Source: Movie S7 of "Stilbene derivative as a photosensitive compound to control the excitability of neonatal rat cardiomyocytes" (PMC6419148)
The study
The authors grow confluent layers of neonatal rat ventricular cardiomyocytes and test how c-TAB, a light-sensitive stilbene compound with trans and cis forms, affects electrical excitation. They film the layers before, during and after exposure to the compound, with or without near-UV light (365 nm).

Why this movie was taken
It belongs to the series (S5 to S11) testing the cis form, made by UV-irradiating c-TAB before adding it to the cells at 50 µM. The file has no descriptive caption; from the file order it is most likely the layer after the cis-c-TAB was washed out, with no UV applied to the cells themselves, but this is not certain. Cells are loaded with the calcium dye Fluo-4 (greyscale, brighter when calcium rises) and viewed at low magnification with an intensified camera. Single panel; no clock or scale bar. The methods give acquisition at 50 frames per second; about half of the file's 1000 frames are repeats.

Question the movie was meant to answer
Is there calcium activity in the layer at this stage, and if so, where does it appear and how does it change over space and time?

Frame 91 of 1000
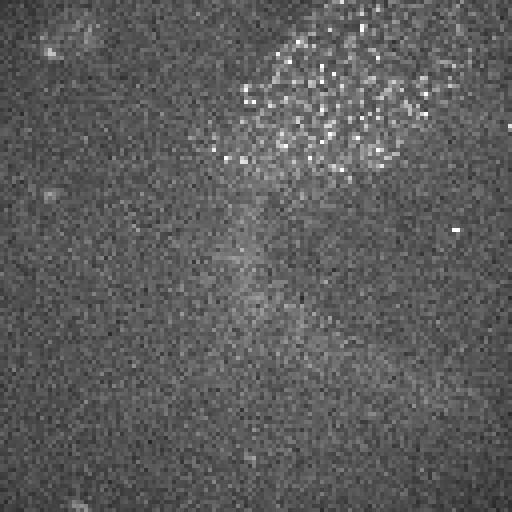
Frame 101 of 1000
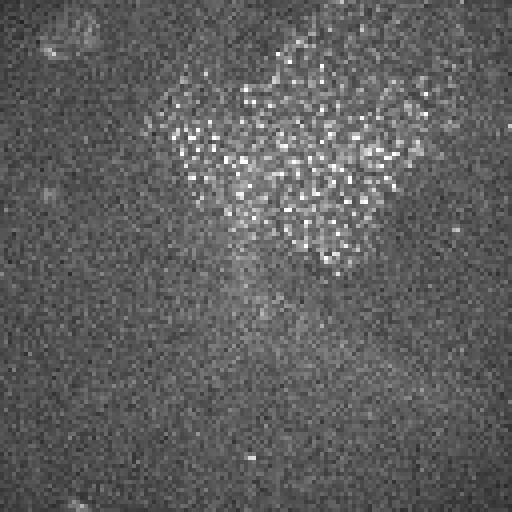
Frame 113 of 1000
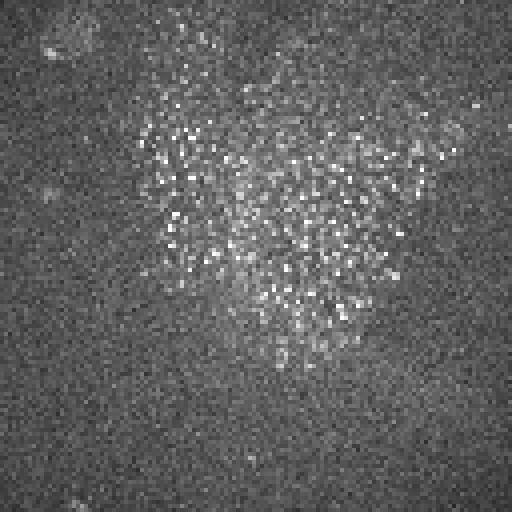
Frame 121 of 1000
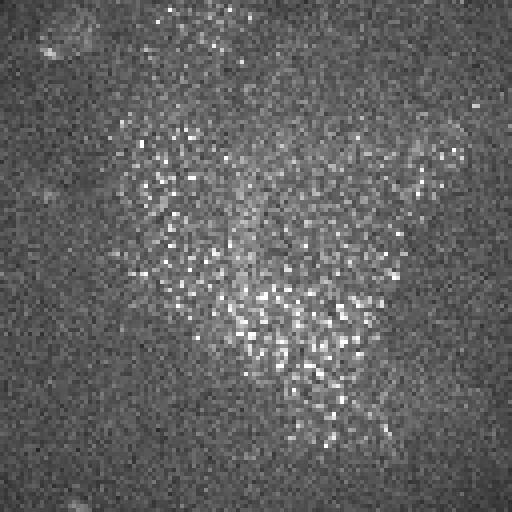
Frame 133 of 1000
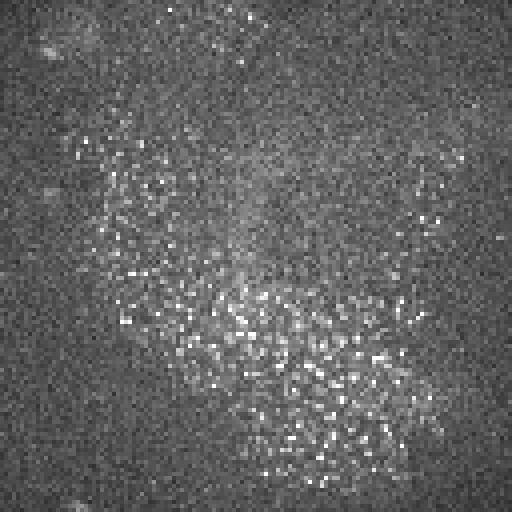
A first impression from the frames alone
The entry-edge cell may fire about twice per conducted wave, suggesting 2:1 exit block from a hidden pacemaker. The notes place an entry-edge spot about 0.15 s before wave 1. In the sampled frames an edge spot is lit near frame 343 (no wave), frames 599-628 (a wave enters near 649) and frames 884-941 (no wave). These times lie roughly 2.6-2.9 s apart, close to half of the 5.8 s between waves. A pacemaking region outside the field may therefore discharge about every 2.9 s, with only alternate discharges exciting the sheet. The slow beat rate would then come from failed exit into resting tissue, not only from slow pacemaking, and residual cis-c-TAB could act there. Against this, the lead before each wave differs (about 0.15 s versus 0.5 s), there are only four firings, and the first may not be the same cell.

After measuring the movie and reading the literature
Edge cell beats alone; 2:1 block not shown
A single spot at the edge of a rat heart-cell layer really does light up four times at about 2.7-second intervals, but its timing does not fit the two waves crossing the layer, and at least four other spots far from the entry point precede both waves just as closely, so it is most likely one of many poorly connected cells beating on their own.

The test that would settle this cannot be run: the wave source lies outside the field and only two waves were filmed. What follows rests on one spot, four firings and two waves.

The spot is real. One native pixel on the top row gives four calcium-like transients at frames 52, 316, 592 and 865, about 2.7 s apart if 50 unique frames per second were acquired. All four are in the same pixel. Two precede waves entering near frames 67 and 647; after the other two, tissue around the spot stays silent in a test that clearly detects both waves. So the alternation the first reader guessed at is seen.

The 2:1 interpretation is not supported. Two spot cycles last 540.6 frames, whereas 533 sheet cells place the waves 578 frames apart (574-582), so the lead changes from about 0.15 to 0.55 s. The front arrives along a broad strip of the edge and does not radiate from the spot. Most tellingly, 5 of 33 repeatedly firing spots lead both waves by 0.6 s or less, and the other four lie 65-143 pixels away; two of those are close together, and one is weak and irregular. Preceding both waves is therefore not evidence of a link to the source.

The movie holds a population of self-paced cells. In S7, 25 of 43 repeatedly firing pixels are mostly out of step with their nearest active neighbours; in S6, under the compound with no wave detected, 67 of 67 are. The period in 53 S6 cells has a median of 196 frames and a 10-90% range of 110-323. Against my reading, the spot is steadier (2% scatter) than typical S6 cells (24%). Out-of-step pixels also occur in controls S5 and S8, so I do not attribute them to c-TAB; S9 also has them, but a diffuse unexplained brightening there rules it out as a clean control.

That neonatal rat cardiomyocytes beat independently when uncoupled is known (PMC517946). Poor coupling of this particular spot is inferred, not measured. The supplement identifies S7 as wash-out, after 30 uM, although the main text and Figure 4 say 50 uM. The paper reports blocked or recovered waves and shows black maps under the compound; the single beaters are not mentioned in what I read.

One in-sheet cell, (32,46), fires with both waves and once alone after each. It is a single case, possibly coincidental, and says nothing about the wave source. An effect of residual compound on exit is untested.

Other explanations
1. Hidden pacemaker with 2:1 exit block (reader). For: the waves follow firings 1 and 3 only (2 of 2); regular spot. Against: 0.4 s mismatch and lead change; no entry focus at the spot; 4 other distant spots lead both waves too. Needs a long, variable exit delay outside the field. About 8%.
2. Loose coupling to the source (electrotonic modulation or parasystole with variable exit). For: spot sits where the waves enter. Against: three intervals show no reset. Not tested further. About 8%.
3. Sensor artefact. For: exactly one native pixel on the border row. Against: graded fast-rise/slow-decay waveform, 4 times at 2% scatter, like interior cells (8,68), (94,124). About 4%.
4. Passive follower of the sheet: excluded, since it fires before both waves and twice without one.
SIDE CASE: in-sheet cell (32,46), onsets 99, 401, 679, 949: fires 2 frames after local wave arrival both times and once after each wave alone, while the ring of neighbours changes +15.0, -0.2, +12.4, +0.5. 1 cell; wave capture and coincidence are not separated. It says nothing about the wave source.

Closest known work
Nearest: PMC517946 (passages opened): neonatal rat cardiomyocytes beat independently when isolated and synchronise after contact. Same: separate single-cell rhythms without coupling. Differs: engineered cell pairs, no sheet wave, no compound. Left as new: only that such beaters are visible in these c-TAB movies.
PMC3174161 (passages opened): theory built on neonatal rat monolayers, where automatic cells in poorly coupled border tissue create ectopic activity that spreads to better coupled tissue. Differs: ischaemic border model.
PMC6864514 (passages opened): TBX18 spheroids beside rat monolayers; beats from the source only 8% (GFP) and 17% (TBX18) in one design, a known failure of source to drive sink. Differs: engineered source.
PMC4452796 (passages opened): suggests low connexin 43 may reveal intrinsic rhythms of cells in rat monolayers. Differs: substrate study.
PMC4807758 (passages opened): azoTAB suppresses spontaneous activity and conduction safety. Differs: other compound; patch clamp.

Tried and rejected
(a) Hot pixel: rejected on waveform. (b) Sub-threshold response to silent firings: none above the null; same test gives about +14 to +16 at waves. (c) Spot as point source: map does not radiate from it. (d) Same cell in other movies: fields do not match. (e) Out-of-step beaters as an effect of the compound: rejected as a claim, since the controls S5 (51 of 1613) and S8 (53 of 843) also have them; the high fraction in S6 and S9 partly follows from the sheet being silent. (f) S9 as a clean no-wave control: rejected; it has a diffuse brightening over almost the whole field, peaking about frame 549 (about +9 grey levels in the mean) and decaying slowly, unexplained. S6 is the only blocked movie used for that argument. (g) My first cell census (17 repeaters) merged neighbours and missed cells such as (39,63); the merged recount is 33. (h) A first event list had 28 negative-going pixels against 70 positive at threshold 40, so later counts use peaks over 60; some weak cells may still be noise.

